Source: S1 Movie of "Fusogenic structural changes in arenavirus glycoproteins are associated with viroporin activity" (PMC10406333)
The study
The authors track single virus particles in live cells to examine how the surface glycoprotein complex (GPc) of Lassa virus and other arenaviruses acts during entry through endosomes, which become acidic.

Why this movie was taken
It is an example of one HIV-1-based pseudovirus carrying Lassa GPc on a human lung epithelial A549 cell. Particles were bound in the cold, and entry was started with warm medium. The particle contains mCherry-CL-YFP-Vpr, cut by the viral protease during maturation: YFP-Vpr stays with the viral core and dims in acid; mCherry becomes a free, pH-insensitive content marker that can leave only through an opening large enough for a protein. YFP appears to be green and mCherry red (overlap yellow); the colours are inferred. The cell itself is not labelled. Single merged panel, maximum projection of 4 planes 1.5 µm apart, every 6 s; printed clock 02:00 to 29:00 (min:s). Scale bar 5 µm.

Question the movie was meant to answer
Do the YFP and mCherry signals of a single particle change over time, and if so, when and how relative to each other?

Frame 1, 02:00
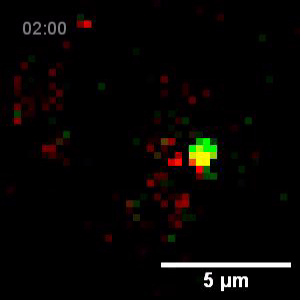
A single pseudovirus is at an early step of entering an A549 cell, with its contents still enclosed and its interior apparently not yet acidified. Its envelope carries Lassa GPc, a trimer of GP1, GP2 and the retained stable signal peptide. From other work, GP1 binds sugar chains on cell-surface receptors such as α-dystroglycan, the cell takes up the particle, and endosomal proton pumps acidify its surroundings. Acid, helped by a switch to LAMP1, then triggers GPc to fuse the viral and endosomal membranes.

The two markers test separate steps. YFP-Vpr on the core reports pH inside the virus, so it should dim if protons cross the envelope and recover if a fusion pore links the interior to neutral cytosol. Free mCherry should leave only once an opening is wide enough for a protein.

At 02:00 both signals are strong and largely overlap in one spot, so the particle holds its mCherry and its YFP is not obviously quenched. Their slight offset probably reflects particle motion or channel registration. The unlabelled cell leaves open whether the virus is on the surface or in a young endosome. The fainter specks, mostly in the mCherry channel, are probably cell autofluorescence and noise.

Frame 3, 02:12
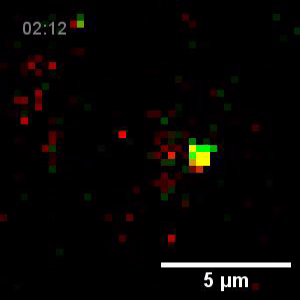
The virus stays in its starting state over these 12 s: it keeps both its mCherry and a strong YFP-Vpr signal, so there is no sign that protons have reached the core or that a protein-sized opening has formed. The YFP patch is slightly smaller in outline, but this is no more than frame-to-frame flicker and does not count as acid quenching.

The particle also barely moves, shifting by no more than a few tenths of a micrometre. It is therefore not being carried quickly along microtubules at this moment. That would fit a virus still held by its receptors at the cell surface or sitting in a slow-moving early endosome, and the movie cannot separate the two.

The mCherry remains offset from YFP in the same direction throughout, which favours channel registration over particle motion as the cause. The faint specks beside the virus change from frame to frame but keep to the same regions, as expected for weak, noisy cell autofluorescence rather than mCherry escaping from the particle.

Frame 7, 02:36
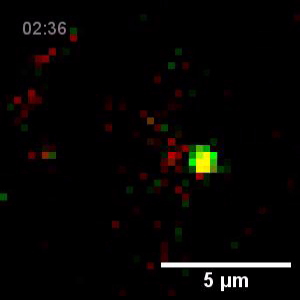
The virus has not moved on to a new entry step in these 24 s. It keeps its mCherry, so no protein-sized opening has formed, and its YFP-Vpr stays strong in every frame, so the core shows no sign of acid. Both signals are near the top of the display range, so a slight early drop in pH could be hidden, but strong quenching could not.

The particle wanders by only about one pixel, roughly 0.2–0.3 µm, with no directed run. It is probably still tethered to its receptors or held in a slow endosome, before GPc meets the acid that would trigger it.

The faint mCherry-channel specks about 1 µm away flicker but stay clustered there, while the virus loses no mCherry. Free mCherry released into the cytosol would spread out in about a second or less, so this cluster is more likely autofluorescence from the cell, perhaps from its vesicles.

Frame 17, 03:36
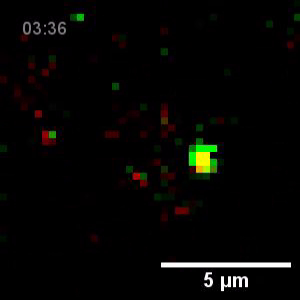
The virus stays in its pre-fusion state for another minute: YFP-Vpr gives no sign of an acidified interior, and the particle keeps its mCherry, so no protein-sized opening has formed. At 03:06 the spot looks more ragged and less saturated, but both signals are strong again by 03:18, so this is probably flicker or a brief focus shift. A real fusion opening would not let the mCherry come back.

YFP senses pH inside the envelope, not in the endosome. The virus could therefore already be in a mildly acidic endosome if few protons have crossed its membrane, or it may not yet have been taken up.

The particle ends within about a pixel of where it began, which strengthens the case for tethering or a slow compartment.

The faint mCherry-channel specks keep to a patch on one side of the virus. Their pixels flicker, and the patch has faded by about a third since 02:00, while the virus itself keeps its mCherry. A patch that stays put and fades as it is imaged fits cell autofluorescence, not leakage.

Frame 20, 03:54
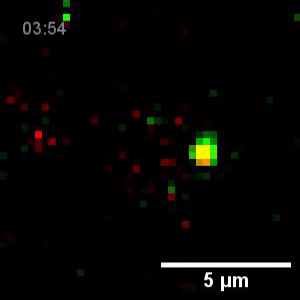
The virus has not changed its state in these 18 s. It still holds its mCherry and has opened no protein-sized hole, and its YFP-Vpr keeps the strength it had in the first two minutes, so the core shows no sign of acid. mCherry reaches a little beyond YFP along one edge of the spot, but that edge is the one favoured by the constant offset between the channels, so it does not mean that YFP is weakening. What would count as protons crossing the envelope is a YFP loss that lasts over many frames while mCherry stays, which would also argue against the particle simply drifting out of focus.

The centre of the spot is still near the top of the display range for both markers, so a mild pH drop could be hidden.

The particle moves only about one pixel, roughly 0.3 µm, with no directed transport, so its location on the surface or in an early endosome remains unresolved.

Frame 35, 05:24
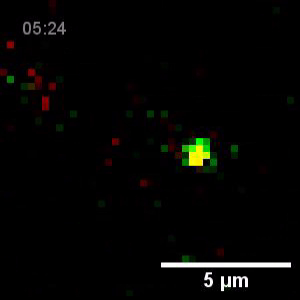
The virus remains in its pre-fusion state for another 90 s. It keeps a strong mCherry core, so no protein-sized opening has formed, and its YFP-Vpr shows no sustained loss. From 04:12 to 05:12 mCherry outweighs YFP along the lower edge of the particle, but the excess switches between corners, and by 05:24 YFP covers the mCherry again. This is flicker plus the channel offset, not protons reaching the core.

The particle ends about one pixel from where it started, with no directed run, so it is probably still tethered or in a slow compartment. More than three minutes of an apparently neutral interior could mean it has not been taken up, its endosome is not yet acidic, or its envelope lets few protons through; YFP-Vpr cannot separate these. Because the centre is near display saturation, a mild pH drop could still be hidden.

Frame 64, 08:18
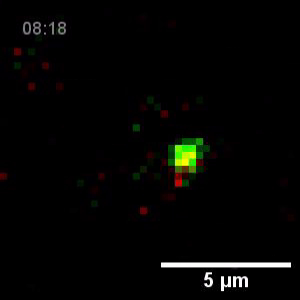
The virus keeps its contents throughout this interval and still shows no acidified interior. Both markers stay strong, with mCherry protruding mainly on one side of the core, as the channel offset would predict. At 08:18 the mCherry in the spot looks fainter, but it is spread more thinly instead of being lost: summed over the particle, it equals its average for the interval. YFP-Vpr is as bright as before. Both are therefore still enclosed, and no protein-sized opening has formed. The spread shape fits a particle that is shifting while its channels and planes are recorded.

The weak mCherry just beside the virus is not evidence of release either, since freed protein would disperse through the cytosol rather than stay there.

The particle wanders back and forth within about 0.5 µm without a directed run, so it is probably still tethered or in a slow compartment, and the movie does not show which.

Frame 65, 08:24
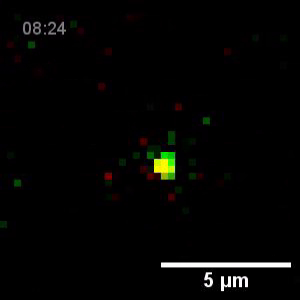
The virus has just made its largest jump so far, about 0.9 µm in 6 s, so it is no longer simply held in place. That is roughly 0.15 µm/s averaged over the step, slower than typical motor runs on microtubules in other work, but a brief run could hide inside the interval. A vesicle carrying the virus may have started to move, although sliding along the surface with its receptors or a shift of the cell edge could do the same, and one step does not show sustained transport.

The particle brings its mCherry with it, strong across its centre, so it has opened no protein-sized pore.

The YFP-Vpr spot has a thinner outer rim and is smaller than at 08:18, while its core stays bright. Its total is within the range of the first six minutes, so this is flicker and gives no sign of protons reaching the core.

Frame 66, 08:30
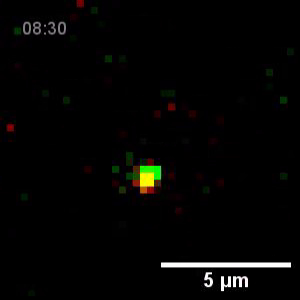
The virus is still moving, with a second large step of about 0.7 µm in 6 s, so the jump to 08:24 was not an isolated twitch. At roughly 0.1 µm/s on average, this is still slow for sustained motor transport as measured in other work. The particle may be inside a vesicle that moves in short runs along the cytoskeleton, or riding with its receptors or the cell edge. Movement alone does not prove uptake.

The virus carries its contents with it: mCherry remains strong in the centre of the particle, so no protein-sized opening has formed. YFP-Vpr stays compact but is very bright, with a strong upper edge, so protons have not visibly reached the core. YFP and mCherry are offset a little more than at 08:24, but no more than in the first minutes, so this is the fixed channel offset and not the markers separating.

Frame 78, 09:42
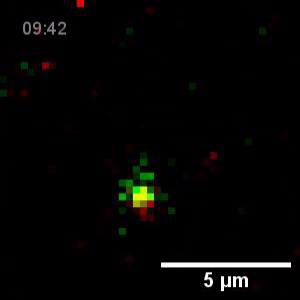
The virus has slowed after its two large steps but is still in its pre-fusion state. It drifts about 0.7 µm over these 72 s, around 0.01 µm/s on average, mostly continuing its earlier direction. This is probably a vesicle making a brief run and then pausing, though receptor-bound sliding or movement of the cell itself would also fit; the movie still does not show whether the virus has been taken up.

The particle keeps both markers. Its mCherry weakens relative to YFP-Vpr at 09:06 but is strong again by 09:18, so this was not loss through a protein-sized opening. The spot is more ragged and its saturated centre smaller at 09:42, with YFP and mCherry both affected. Protons entering the virus should dim YFP selectively, so a shift in depth or flicker is the likelier cause. YFP still extends beyond mCherry on one side, giving no sign of acidification.

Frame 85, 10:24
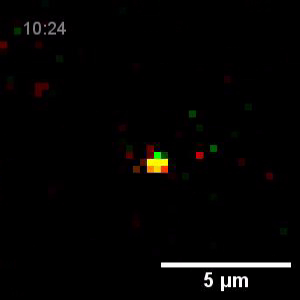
The virus has probably begun to acidify inside. Between 09:42 and 09:48 YFP-Vpr drops to about 60% of its level over the preceding minute and stays there in every frame to 10:24, whereas the particle's mCherry hardly changes. Earlier dips recovered within a frame or two; this one has lasted for more than half a minute. A selective, lasting loss of YFP argues against a focus shift, and the retained mCherry means that no protein-sized opening has formed. Protons are therefore probably reaching the core through an envelope that still holds protein, which would place the virus in an endosome that is turning acidic.

The virus has also made its fastest move yet. From 09:42 to 10:00 it barely moves, then shifts by a few tenths of a micrometre up to 10:18, and covers about 1.3 µm in the last 6 s. That averages 0.2 µm/s, and a faster run with a pause could hide within the interval. Pausing and then running is typical of endosomes in other cells and supports a carrier vesicle pulled by motors, although the membrane is unlabelled. The YFP drop comes before the jump, so motion during imaging does not explain it.

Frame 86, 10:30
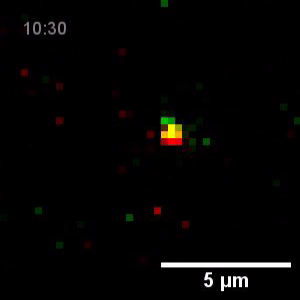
The virus keeps running: it covers about 1.3 µm in 6 s, right after a step of about the same size. Two such steps in a row, each averaging about 0.2 µm/s, make tethering to a fixed surface receptor unlikely. They fit a vesicle pulled along the cytoskeleton, probably by microtubule motors, which would mean the virus has been taken up. With no membrane label, fast sliding along the cell surface remains possible.

The particle keeps a strong mCherry signal, so no protein-sized opening has formed. YFP-Vpr stays at the reduced level it has held since 09:48, neither recovering nor falling further in this step, so the core probably sits in a mildly acidic interior while its carrier moves. YFP lies toward the leading side and mCherry alone fills the trailing edge. This is the usual channel offset, made more obvious because less YFP is left to cover the mCherry, and not the core separating from its contents.

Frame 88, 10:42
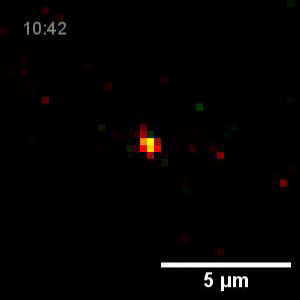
The virus has broken off its straight run, and its YFP-Vpr takes a second step down. It backs up about 0.5 µm by 10:36, then moves about 0.9 µm sideways by 10:42. Such reversals and turns are common for endosomes pulled by opposing motors or switching tracks in other cells, so a carrier vesicle remains likely, though unproven.

At 10:36 YFP is still at the level it has held since 09:48 and extends beyond mCherry on its usual side even though the virus has reversed, as a fixed channel offset predicts.

At 10:42 YFP falls to about half of that level. Its YFP-only edge is nearly gone, and strong YFP is confined to the centre, while mCherry surrounds it on several sides and is undiminished. With the loss that began at 09:48, this suggests that the interior is becoming more acidic, with protons crossing an envelope that still retains protein. The virus probably sits in an endosome whose pH is falling, although this last step rests on one frame.

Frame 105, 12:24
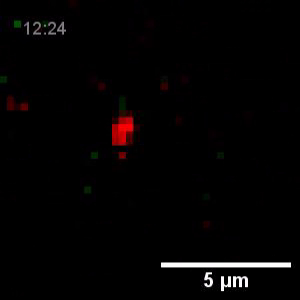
The virus completes the loss of its YFP-Vpr signal while keeping its mCherry, so protons have most likely filled its interior through an envelope still closed to proteins. After the drop at 10:42 YFP does not return to its former strength: to 11:24 it stays near a third of its level before 09:48, from 11:30 to 11:54 near a sixth, and from 12:00 it is at background. The whole fall takes a little over two minutes and looks stepwise, as expected if the pH around the core drops progressively.

mCherry stays strong apart from a single dim frame at 12:00, which argues against focus drift and against a protein-sized opening. Bleaching is unlikely to remove YFP this fast after almost eight bright minutes. Losing the core alone, with mCherry left behind, is hard to explain; recovery of YFP later would confirm quenching.

The virus is therefore probably inside an acidic endosome, which settles much of the doubt about uptake. It also moves about 1.7 µm between 11:48 and 12:06, as the last YFP disappears, then pauses, consistent with a carrier vesicle. Protons may be crossing by slow leak, the endosome may be acidifying gradually, or acid-activated GPc may make the viral membrane permeable; one particle cannot tell.

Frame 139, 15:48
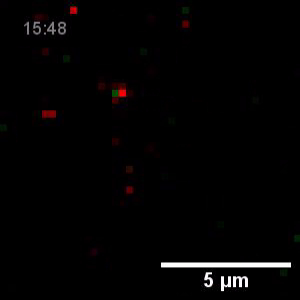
The virus stays acidified for more than three minutes after its YFP-Vpr dimmed, so its interior has probably not yet been joined to the neutral cytosol by a fusion pore. A weak YFP pixel appears on the particle at 13:00, 13:30 and 15:48. It does not last and is hardly above the scattered background, so it is either noise or residual YFP and does not count as recovery.

The particle keeps most of its mCherry through 15:42, which strengthens the view that protons crossed an envelope still closed to proteins. At times, as at 14:42, its mCherry is spread over a larger, dimmer spot, but the total is unchanged. Only at 15:48 does it fall to about one bright pixel, roughly 40% of its usual total. One frame does not establish content release; flicker or a shift in depth could also explain it, and quenched YFP can no longer serve as a focus check.

The virus moves only about 1.5 µm in net terms, but it is more restless than before: it shifts back and forth, often by 0.3–0.4 µm and at most about 0.9 µm in 6 s. That fits an endosome jostled by motors without a sustained run, although the dim spot makes its position less certain.

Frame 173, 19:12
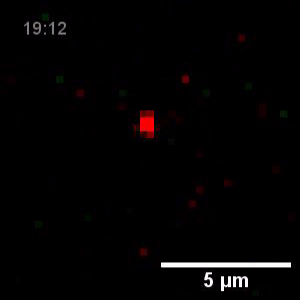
The virus is still waiting in an acidic compartment, with its envelope closed to proteins. Its mCherry is back near its usual level by 16:00 and stays strong to 19:12, so the dip at 15:48 was not content release. A depth shift or movement during exposure is the likelier cause.

YFP-Vpr has now been dark for about seven minutes. A faint YFP tint on the particle at 18:36 is gone by 19:12, so it is not recovery, and nothing suggests that a fusion pore has joined the interior to neutral cytosol. Until YFP recovers, quenching remains the best reading rather than a proven one. Low pH alone has evidently not been enough for rapid fusion; GPc may still be awaiting LAMP1 or a more mature endosome.

The carrier makes its fastest run so far between 16:54 and 17:00, about 3.4 µm in 6 s or nearly 0.6 µm/s, then comes back by about 2.5 µm over the next 24 s. This speed and the reversal are hard to explain without motors and fit a late endosome pulled in opposite directions. Later moves are smaller, and the virus ends only 1.6 µm from where it began.

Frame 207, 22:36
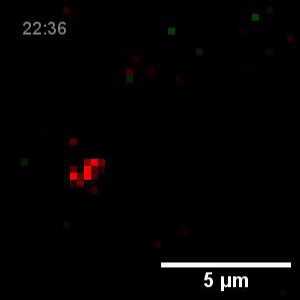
The virus remains acidified and unfused through this interval, although its mCherry looks broken up in the last frame. Until 22:30 mCherry stays strong and mostly compact, so the envelope still holds protein, and YFP-Vpr stays dark apart from a faint single-pixel tint at 21:36 that does not last.

At 22:36 mCherry forms an uneven patch about 1.4 µm across, but its total is not reduced. The likeliest cause is fast movement of the endosome while the planes were being recorded, since projection would then show the particle at several positions. Free mCherry entering the cytosol should disperse instead of staying clustered, and YFP has not recovered as a pore to neutral cytosol would predict.

The carrier endosome wanders within about 1 µm until 21:24, moves about 2 µm by 21:36, pauses, and then becomes very mobile: about 2.5 µm in the 6 s to 22:30 and 1.7 µm in the next 6 s, in a different direction. This fits renewed motor-driven transport and supports motion as the cause of the broken shape.

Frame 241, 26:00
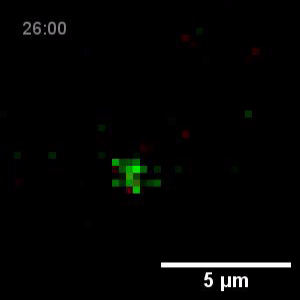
The virus has most likely fused with the endosome and opened a pore wide enough for protein, all within one 6 s interval. At 25:54 it still carries its full mCherry and dark YFP-Vpr; at 26:00 YFP has returned to roughly 70% of its brightness before dimming and mCherry has fallen to about a quarter of its level. Because the two markers change in opposite directions, neither defocus nor bleaching explains this. Neutralizing the endosome could restore YFP but would not remove mCherry.

GPc has therefore probably joined the interior to neutral cytosol, freeing mCherry to diffuse away while the core keeps YFP-Vpr. A small pore that restored pH first would have had to widen in less than 6 s. In other work such simultaneous changes are common for Lassa pseudoviruses, while other pores widen only after seconds to minutes [PMC9410554]. YFP's return also supports quenching, lasting about 14 minutes from 12:00, over loss of the core.

Earlier mCherry dips were not release. The broken mCherry at 22:36 is compact again by 22:48; the spot then dims from 23:00 and nearly vanishes at 23:24, but is strong again at 23:30 with YFP still dark, so the particle probably left the imaged depth. The ragged YFP at 26:00 lies only 0.8–0.9 µm from the mCherry particle 6 s before, within its usual step, so a different YFP-only particle is unlikely.

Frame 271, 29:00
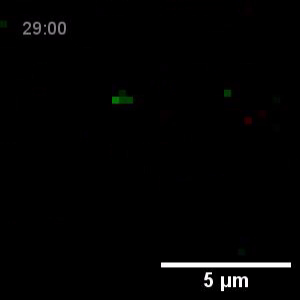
The virus has probably completed fusion and left its core in neutral cytosol. YFP-Vpr is bright in most frames to 27:18, and mCherry falls further, to about a tenth of its level before fusion by 27:00. Lasting mCherry loss with restored YFP strengthens the case for a GPc pore that widened enough to release protein. YFP dips sharply at 26:36 and 26:48 and recovers within 6 s, so the core probably moves in and out of the imaged depth. A small mCherry speck lies within about 1.5 µm of the core at 27:24, 27:30 and 27:36. It could be residue or a nearby vesicle, but is not a refilled particle.

From 27:36 the YFP spot makes an almost straight run. It covers about 2 µm by 27:48, is lost around 28:00, and is found further along the same line at 28:18 to 28:30, about 6 µm from its start, or roughly 0.1 µm/s. A dim spot about 3 µm back, at 28:42 and 29:00, may be the same core returning. Motors could carry the core, or it may still be attached to the endosome. The gap leaves its identity likely but not certain.

The spot also grows dimmer. In other work YFP-Vpr comes off HIV-1 cores over minutes after fusion, including in A549 cells, without bleaching [PMC4625717], so shedding is a likely cause, with depth changes adding to it.

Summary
Lassa GPc brings the virus into the cell and, from other work, fuses it with the membrane of an acidic endosome, helped by a switch to LAMP1. Until 09:42 this pseudovirus keeps bright YFP-Vpr and mCherry, so its interior is near neutral and closed to proteins. It barely moves until 08:18, then travels in bursts, probably inside a vesicle pulled by motors. From 09:48 YFP-Vpr falls in steps, to about 60%, a third and a sixth of its earlier level, and is at background by 12:00, while mCherry stays. Protons have most likely crossed an envelope still closed to proteins. The virus then remains acidified for about 14 minutes, moving back and forth with runs of up to 3.4 µm in 6 s and still holding mCherry, whose temporary dips all recover. Between 25:54 and 26:00 YFP-Vpr returns and most mCherry is lost. GPc has probably opened a pore that connected the interior to neutral cytosol and was soon wide enough for protein. The core is bright in most frames to 27:18, then dims, and from 27:36 probably runs about 6 µm before a fainter spot appears part of the way back.

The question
Yes, both signals change, at different times. YFP-Vpr falls first (09:48 to 12:00) while mCherry persists, stays dark through 25:54, then returns at 26:00 as mCherry is lost. The frames at 09:42, 09:48, 10:42, 12:24, 25:54, 26:00 and 26:30 show this best. The movie answers clearly for the order of events in this particle: acidification well before fusion, then release of content. YFP return and mCherry loss fall in the same 6 s step, so a small pore that restored pH first would have lasted less than that. Saturation could hide a mild early drop in pH. The particle's identity is uncertain only after about 27:54. One particle cannot show how typical this is.

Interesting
1. The virus fuses about 14 minutes after its interior acidifies. Low pH inside is evidently not sufficient for prompt fusion, so LAMP1, endosome maturation or slow GPc activation may limit it. In other work on avian DF-1 cells, human LAMP1 cut this lag from about 18 to 8 minutes on average [PMC9410554], and a late-endosome lipid, BMP, promotes Lassa pores [PMC8448326]. The delay is well supported, the cause a guess. Test: measure delays in LAMP1-knockout cells, with endosome markers.

2. YFP-Vpr dims in steps over about two minutes after almost eight bright minutes. Either the endosome acidifies progressively, or acid-triggered GPc makes the viral membrane leaky to protons. Quite sure the dimming is selective and lasting; its cause is open. Test: add an external pH sensor to the virus, and compare fusion-dead GPc mutants and other viral glycoproteins. Raising endosomal pH should restore YFP but not remove mCherry.

3. Large movements begin about a minute and a half before dimming, and after fusion the YFP spot runs several micrometres while fading. Motors may carry first the endosome, then the core, and the core may shed YFP-Vpr, as in other work [PMC4625717]. The early link is plausible, the late tracking moderate because the spot is lost for some seconds. Test: label membranes, depolymerize microtubules, and image deeper stacks faster.

